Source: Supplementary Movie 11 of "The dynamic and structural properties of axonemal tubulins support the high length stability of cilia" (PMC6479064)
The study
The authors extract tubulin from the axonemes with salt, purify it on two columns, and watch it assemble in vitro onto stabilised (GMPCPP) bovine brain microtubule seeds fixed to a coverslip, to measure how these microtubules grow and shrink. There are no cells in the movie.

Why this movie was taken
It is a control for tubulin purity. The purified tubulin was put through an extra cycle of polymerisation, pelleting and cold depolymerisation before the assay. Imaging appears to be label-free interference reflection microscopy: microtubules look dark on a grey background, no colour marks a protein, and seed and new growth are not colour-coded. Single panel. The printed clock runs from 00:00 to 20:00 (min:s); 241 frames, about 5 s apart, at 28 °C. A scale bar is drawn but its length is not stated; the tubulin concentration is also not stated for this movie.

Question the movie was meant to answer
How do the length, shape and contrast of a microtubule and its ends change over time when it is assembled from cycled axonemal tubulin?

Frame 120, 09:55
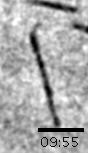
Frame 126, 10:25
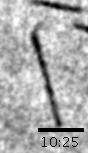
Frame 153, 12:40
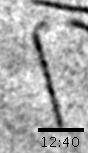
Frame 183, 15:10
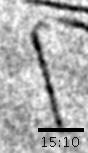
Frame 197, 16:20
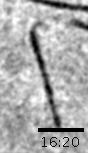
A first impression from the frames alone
The end may lift and later bend at nearly the same lattice site, as if around a built-in weak joint. Seen: at 08:50-09:10 the end lifts, and dark lattice stops well inside its former tip. At 16:20-16:35 dark lattice bends, and by 19:25-20:00 the vertex has settled close to where that dark lattice stopped, within roughly 0.1 bar by eye. Judging by where the tip stood earlier, this stretch was built at about 05:00-07:25, around when the tip first turned blurred (05:45) and hooked (06:30). The seed-only length at 00:00 ends further in, so the joint is probably in axonemal lattice and not at the seed junction. Inference: assembly may have changed there, for example by losing a protofilament or closing imperfectly, leaving a flexible defect that is reused ten minutes later. Known: lattice defects and changes in protofilament number occur in microtubules grown in vitro. The notes treat the lift and the bend as separate events.

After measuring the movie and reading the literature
Lift and bend are near neighbours, joint unproven
A growing microtubule end briefly rises off the glass and ten minutes later bends in roughly the same region, but the bend is a smooth arc starting near the glued-down seed, so a built-in weak joint is not needed to explain it.

The decisive tests of a weak joint, a labelled seed end and protofilament counts by cryo-tomography, cannot be done on this movie. What can be tested is whether the lift and the later bend share a site. This is one filament, one lift and one bend.

Both events are seen. At 08:50 the dark edge jumps inward by 9.4 px (0.6 µm), the stretch beyond turns brighter than background, and it darkens again over about 35 s. That fits an end raised off the glass; partial shrinkage with fast regrowth may contribute. From 16:25 the outer lattice bows sideways by up to 1.5 px, about ten times the noise.

Are they at the same place? Roughly. The lift edge is at s = 84-86. The point of greatest displacement is at 82.5-86, and a kink fitted to the inner stretch alone gives 84.5-86.5, which support the reader. Wider fits put the kink at 87.5-91.5. In the last minute a straight line plus smooth arc beats a kink in 5 of 5 fit ranges and starts at 80.5-82.5; the same test told synthetic kinks from arcs. The arc onset moved inward from about 86.5 to 81. So the region is shared, but a sharp fixed joint is not shown. The lattice there was also built earlier than claimed, at 01:40-03:20.

The ordinary explanation is an unattached overhang. Seeds are held by antibodies, and Fig. 2a draws the extension without anchors. At 4 of 4 ends that lift (main movie, both ends of Movie 1, one of Movie 12) the lift edge lies beyond the end seen in the first frame. The late arc begins within about 3 px of that starting end. The lift's dark edge marks a height, so it should fall outside the true pivot. These steps are inferred: the seed end is invisible and height uncalibrated. The curl straightening and darkening is in the paper's text and model.

Evidence against this reading must be stated. In Movie 12 a fitted kink (94.5) falls on the lift edge (mostly 90-95), about 10 px beyond its starting end, although kink and arc fit equally badly. In Movie 1, 2 of 2 ends show bends starting inward of the lift edge. The first-motion estimate varied from 61 to 81 between windows.

The paper does not discuss lifts or joints in what I read; a reviewer did raise out-of-plane bending. A softer stretch near the seed remains possible at about 10%.

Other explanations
1. Built-in weak joint (about 12%, raised after the Movie 12 result). For: displacement peak and short-range kink match the lift edge; Movie 12 kink 94.5 matches its lift edge. Against: arc beats kink in all 5 fit ranges late in the main movie; arc onset shifts inward by about 5 px; 2 of 2 Movie 1 ends do not show a match. A soft stretch, as opposed to a sharp joint, is not excluded.
2. Partial catastrophe with fast templated regrowth in frames 107-114 (about 25% that it contributes). For: 9.4 px in 5 s is about 7 µm/min, near the paper's mean 9.93; Fig. 4e and Fig. 5 stage IV describe such events. Against: bright contrast fills the vacated stretch.
3. The lift edge is where full-contrast lattice gives way to a dim, incomplete or rising tip (about 35%, compatible with the best explanation). For: contrast falls from -168 to -56 over s 80-96 in frames 81-104; Movie 12's edge stood at 91-95 in frames 25-57 and was again mostly 90-95 when lifted. Against: dimness does not separate fewer protofilaments from greater height.
4. Contact with the neighbouring filament drives the late bend (about 20% that it contributes): the tip nears it by frames 228-241; no force measurable.
5. Drift: rejected, registration about 1 px.
These are not exclusive, so they do not sum to 100%.

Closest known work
Nearest opened: PMC6479064 (source). Same: curved axonemal tips that straighten and darken, seeds anchored by antibodies. Left as new: only a position comparison of lift and bend in one filament, which does not establish a joint. PMC8713758 (opened, passages): persistent incomplete-lattice defects at drug-rich sites when seed and growth conditions mismatch; same idea of an assembly defect that stays in place, but seen through drug binding, rescues and catastrophes; no bending joint in the passages read. PMC6510761 (abstract only): microtubule height by fluorescence interference; different method and gliding filaments. PMC5576077 (abstract only): lattice integrity manipulated in vitro; no shared hinge in the abstract.

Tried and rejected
Drift as cause of the match. My first claim that the vertex slides 98 -> 91.5 was too strong: the wide fit includes the curl base. My first parabola test was also incomplete: the kink beat the parabola in frames 199-218 (0.41-0.52 against 0.56-0.68) and tied with or slightly beat it for short ranges late (0.17 against 0.18, s 70-96). It was replaced by kink against straight-plus-arc. Curvature peaks were noisy (late 89.5 ± 3-7). Adverse: Movie 12 kink equals its lift edge; Movie 12 fits are poor (rms 0.45) and cover a long curved filament, so this is weak evidence either way. Its edge detector also gave isolated jumps (119 at frame 79). Literature search for a hinge at the seed junction found nothing relevant (titles and abstracts only).

